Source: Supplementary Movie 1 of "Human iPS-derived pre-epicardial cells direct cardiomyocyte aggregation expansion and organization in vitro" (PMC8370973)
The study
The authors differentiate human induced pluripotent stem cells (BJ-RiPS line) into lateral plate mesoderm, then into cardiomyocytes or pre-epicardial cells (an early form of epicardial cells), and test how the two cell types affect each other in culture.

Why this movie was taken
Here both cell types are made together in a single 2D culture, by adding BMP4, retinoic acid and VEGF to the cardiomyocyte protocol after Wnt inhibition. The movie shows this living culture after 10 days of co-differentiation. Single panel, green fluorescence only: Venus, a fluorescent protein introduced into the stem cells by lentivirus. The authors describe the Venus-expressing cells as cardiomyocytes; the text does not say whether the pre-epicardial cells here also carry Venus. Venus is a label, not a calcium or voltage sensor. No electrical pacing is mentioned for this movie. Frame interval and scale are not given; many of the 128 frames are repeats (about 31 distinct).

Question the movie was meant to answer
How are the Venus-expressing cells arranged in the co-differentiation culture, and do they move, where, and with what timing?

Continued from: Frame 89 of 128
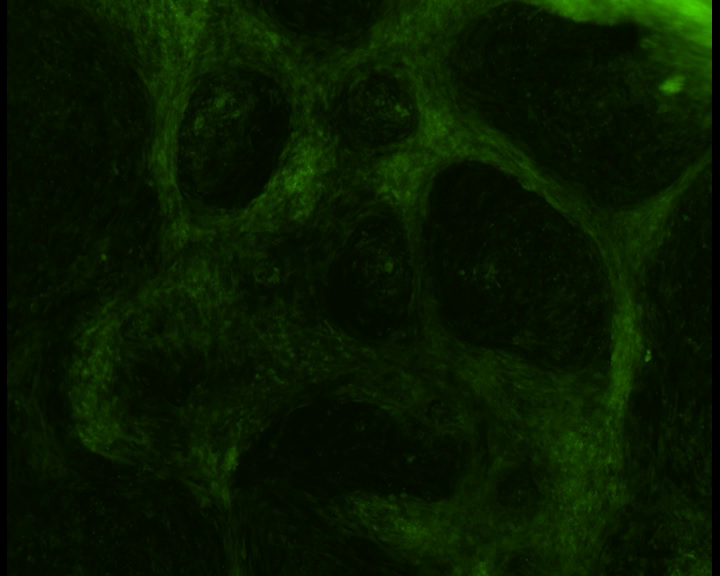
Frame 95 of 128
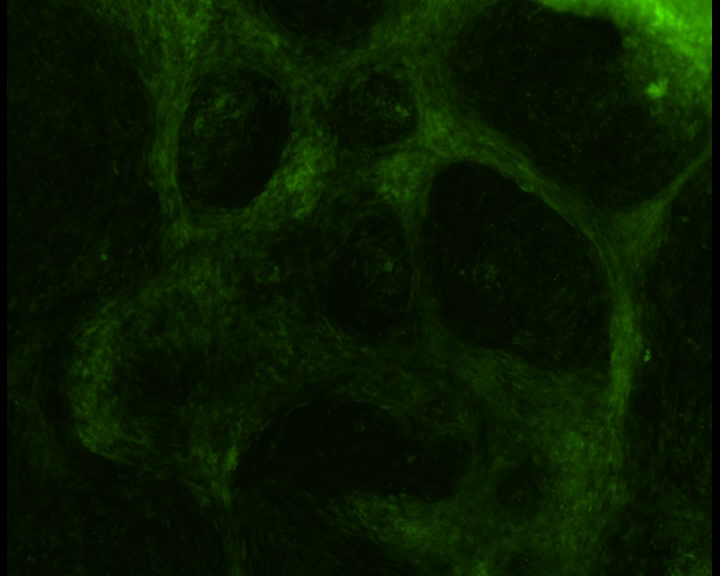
The mass returns toward the network as the near cords and central sheet contract again, closing another unpaced cycle. As at frames 14, 33 and 76, cords on opposite sides of the rounded territories shift toward one another, the central sheet is drawn toward the mass, and the farthest sheets are only slightly involved. The mass's inward position has therefore repeatedly coincided with contraction of the near network, so it is unlikely to be plain rest.

The faint patch travels slightly farther than the attached cluster, so the dim tissue again moves along a graded pull. The side of the mass refills part of the dark pocket while its margin there withdraws. Crisp texture returns and the drawn-out cluster becomes compact, which fits slower movement here or a return to focus.

The side strand narrows toward its outer end and meets the edge of view closer to the mass, while the junction at its base shifts back inward. A strand thicker during the outward phase could mean that its own cardiomyocytes shorten and bulge with the mass, since simple stretching would thin it; thicker junction tissue moving into the same place, bending or a depth change could also contribute. The neighbouring dim territory's cluster barely shifts.

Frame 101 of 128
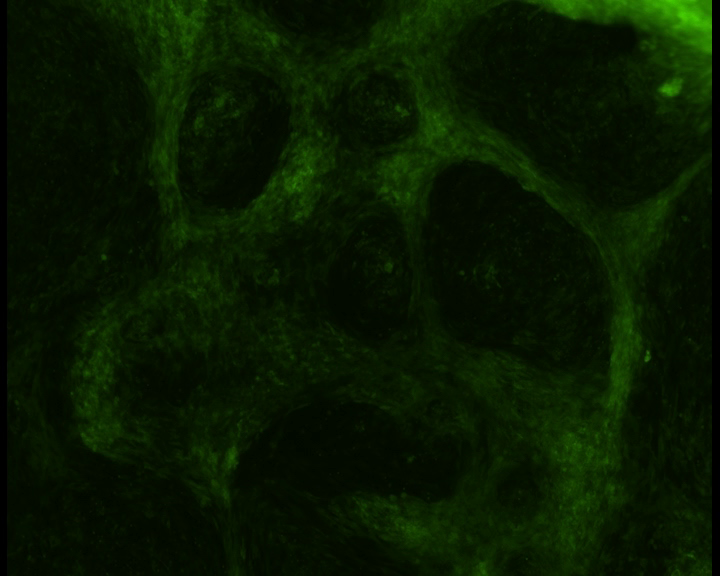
The mass moves outward while the network's contraction passes to its far sheets, the same pairing as at frame 39. The flanks of the far tissue are shifted toward each other, and the cords nearer the mass are returning to rest. The near-to-far order has thus repeated again without pacing, as expected of spontaneous beats spreading through the connected cardiomyocytes.

Bright tissue in the mass appears to travel farthest, then the faint patch beside the dark pocket, with the attached cluster close behind, so force still fades through the dim tissue. The pocket widens as the side withdraws and the mass's margin deepens into the territory. Texture blurs in both the mass and cluster, from motion during the exposure, loss of focus as tissue shortens, or both.

The side strand broadens again and its outer end lies farther from the mass. The tissue at its base is pulled outward along the strand by a small amount, so the junction yields with the swing. The strand's cardiomyocytes may be shortening with the mass, though bending or a depth change remains possible. The neighbouring dim territory's cluster keeps its place.

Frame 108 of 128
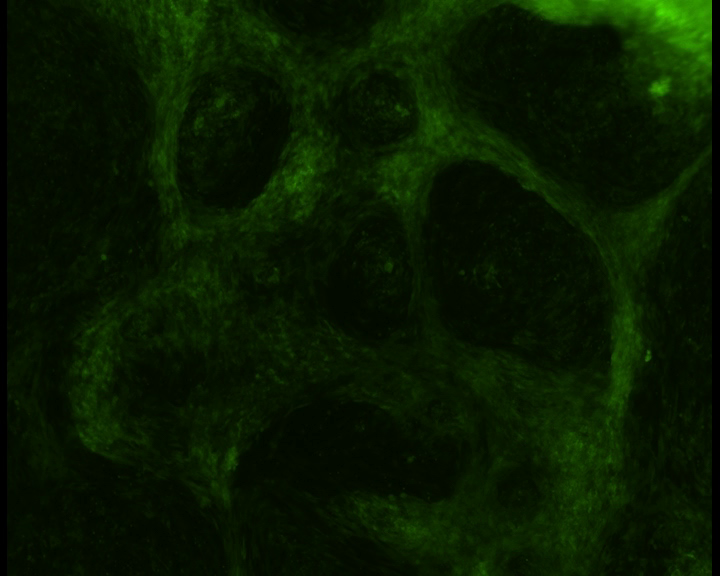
The far sheets relax and the mass moves inward, with only the cords beside it beginning to shift. This repeats the state at frame 45: tissue near the mass slightly displaced, the central and far sheets at rest. It probably marks the start of another beat on the mass's side of the network, though at this short range the moving mass could also tug these cords directly.

Bright tissue within the mass travels farthest, then the faint patch, then the attached cluster, so the dim tissue unloads along the gradient on which it was stretched. The side of the mass refills part of the dark pocket. The mass is less sharply resolved than at frame 45 and streaky, so it is probably still moving, whereas the cluster has become compact and lobed.

The outer end of the side strand meets the edge of view closer to the mass, while its base and the long cord shift little. Motion greatest at the far end suggests that the strand is pulled or bent from beyond view, although its own cardiomyocytes may also change length. The line splitting in distant sheets at the preceding step reflects their return from displaced to resting positions. The neighbouring dim territory's cluster is sharp.

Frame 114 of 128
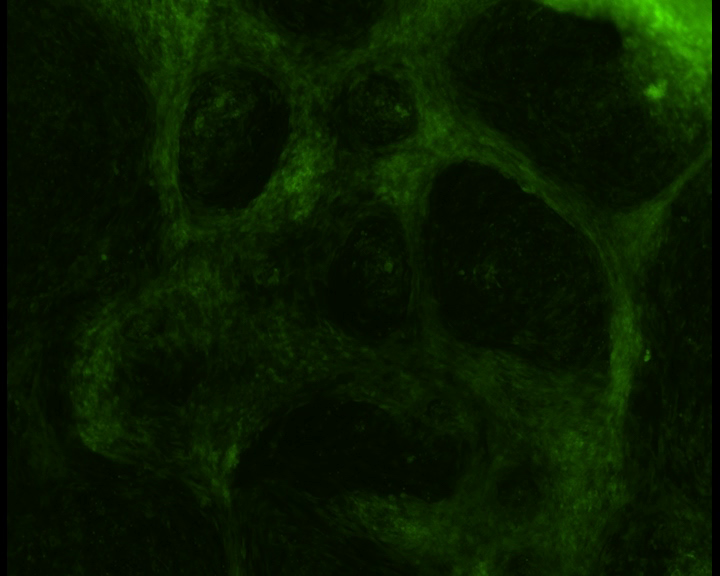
The contraction that involved only the cords beside the mass at frame 108 has spread through the whole Venus-bright network, just as it did from frame 45 to frame 51. Near cords, central sheet and the farthest sheets are all displaced, with opposite flanks of the rounded territories moving toward each other. The repetition makes a spreading beat a better explanation than chance overlap of independent beats, although sparse sampling cannot give its speed. The neighbouring dim territory's cluster keeps its place.

The mass stays on the inward side and deforms. Its bright tissue and the attached cluster make a further inward step, while its side begins to leave the dark pocket and its margin draws back from the dark territory. Parts of the mass again move in different directions, which suggests shear within thick tissue. Texture becomes crisper in the mass and surrounding dim tissue, so movement has slowed or the tissue has returned to focus.

The side strand ends slender, with its outer end closer to the mass. The line splitting at the preceding step contains only the positions before and after, so it gives no evidence of an extra outward beat inside this interval.

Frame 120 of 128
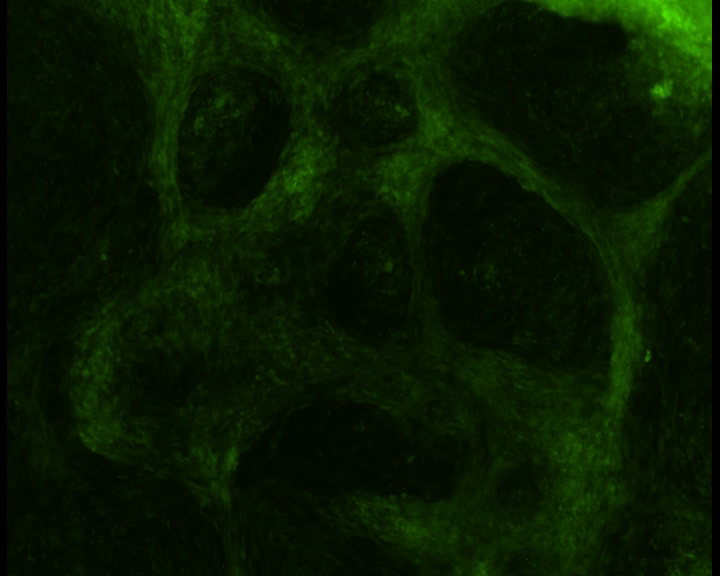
The near network lets go first and the far sheets remain slightly contracted, repeating the late stage seen at frame 58. The cords nearer the mass have returned to their resting places, while the flanks of the tissue farthest from the mass are still shifted toward each other. Residual displacement at the far end, with the intervening cords at rest, again argues that these cardiomyocytes hold their own tension.

The mass moves outward from its inward position but stops short of its frame 1 place, so this is a partial return, as at frame 58, rather than a new outward beat. Bright tissue within it travels farthest, while the faint patch and attached cluster move less and by similar amounts, so the dim tissue is drawn along by a graded pull. The side of the mass withdraws from the dark pocket. The cluster stays lobed and texture stays crisp, which fits slow movement and shows that crisp texture alone does not identify the inward position.

The side strand returns close to its resting position, its outer end slightly farther from the mass. The neighbouring dim territory's cluster holds position.

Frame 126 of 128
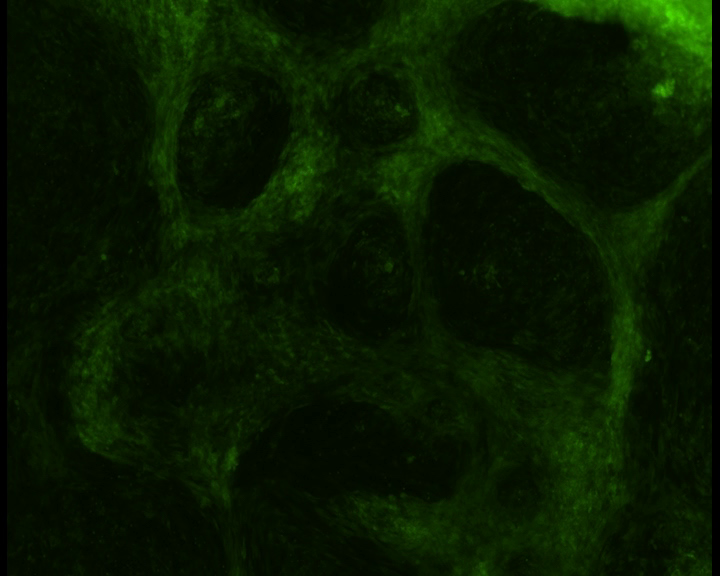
The tissue settles into a quiet interval. The far sheets lose the small displacement they still had at frame 120, so the whole network now lies at its resting layout. The mass creeps a little farther outward, almost back to its frame 1 position, without a swing. Bright tissue within it moves most, then the faint patch and the attached cluster by a small step, so the same graded pull continues through the dim tissue as the dark pocket opens slightly. No line splitting is visible, and the cluster keeps its lobed form and fine texture.

The same pause, with the same creep, separated frame 58 from the strong pull at frame 70. It probably reflects late relaxation of the far cardiomyocytes and elastic settling of stretched attachments between beats.

The long cord, junction, side strand and neighbouring dim territory's cluster hold position. The layout matches frames 1 and 64 closely: only the mass ends slightly inward of where it began. The network has therefore moved repeatedly and returned, which is contractile displacement rather than visible migration.

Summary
The Venus-expressing cells, described as cardiomyocytes, form a network of cords and sheets around rounded, weakly labelled territories. A Venus-bright mass that continues beyond the edge of view swings back and forth without reported pacing, most likely spontaneous beating. It lies outward, away from the network, at frames 8, 39, 70, 89 and 101, and inward at 14, 33, 45-51, 76, 95 and 108-114. It passes near its starting place at 1, 20, 64, 83 and 126. Dim tissue, a bright cluster, the side strand and the Y-shaped junction are pulled along, less with distance. The network makes its own smaller movements, roughly a tenth as large, in six excursions: 14-20, 33-39, 51-58, 76-83, 95-101 and 114-120. It is near rest between them (1, 26, 64-70, 89, 126), apart from cords beside the mass at 45 and 108. In most excursions cords near the mass are displaced first or release first, and the farthest sheets last. The resting layout is the same at frames 1, 64 and 126.

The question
The movie answers much of it. Arrangement is clear from frame 1: connected cords and sheets enclose dim territories. Movement is clear: repeated, reversible displacement is largest in the mass, but it involves nearly all Venus-bright tissue, with no visible migration. Timing is partly answered. The mass and network are linked in sequence but not in step: the mass can be far outward while the distant network rests (8, 70), and far sheets can stay displaced after nearer cords have relaxed (58, 120). Local shortening after excitation spreads through coupled cardiomyocytes explains this better than a pull from the mass. Six network excursions in 128 frames give about one per 20 frames, with a longer pause around 58-70, but this is not a beat rate in real time. There are only about 21 distinct moments, some frames interleave two of them, and aliasing could hide or reorder beats. Conduction delay, the active phase of the mass and the presence of pre-epicardial cells stay unresolved.

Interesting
First, movement starts in cords beside the mass (45, 108), then fills the network (51, 114), and ends in the farthest sheets (58, 120). Spread from the mass's side is probable; its speed and its electrical nature are unknown. Spontaneous excitation crosses iPSC-cardiomyocyte sheets from one region elsewhere, though contraction can start at several sites (PMC7511828). Fast, time-stamped calcium imaging would test it, and cutting the cords would separate conduction from towing.

Second, nearly the same sequence of states recurs after about 62 frames (1-58 and 64-120). It is not looped footage, because small differences persist. The rhythm could be regular but sparsely sampled, or grouped in threes with a pause. I am sure of the recurrence, not its cause; a faster recording would decide.

Third, a cluster in a neighbouring dim territory stays still while surrounding Venus-bright tissue moves. Such territories may be non-contractile or mechanically isolated. Staining for troponin T, WT1 and connexin 43, with calcium imaging, would help. The side strand's narrowing inward (76, 95) and broadening outward (101) is less certain, since tissue of different thickness also shifts along it.

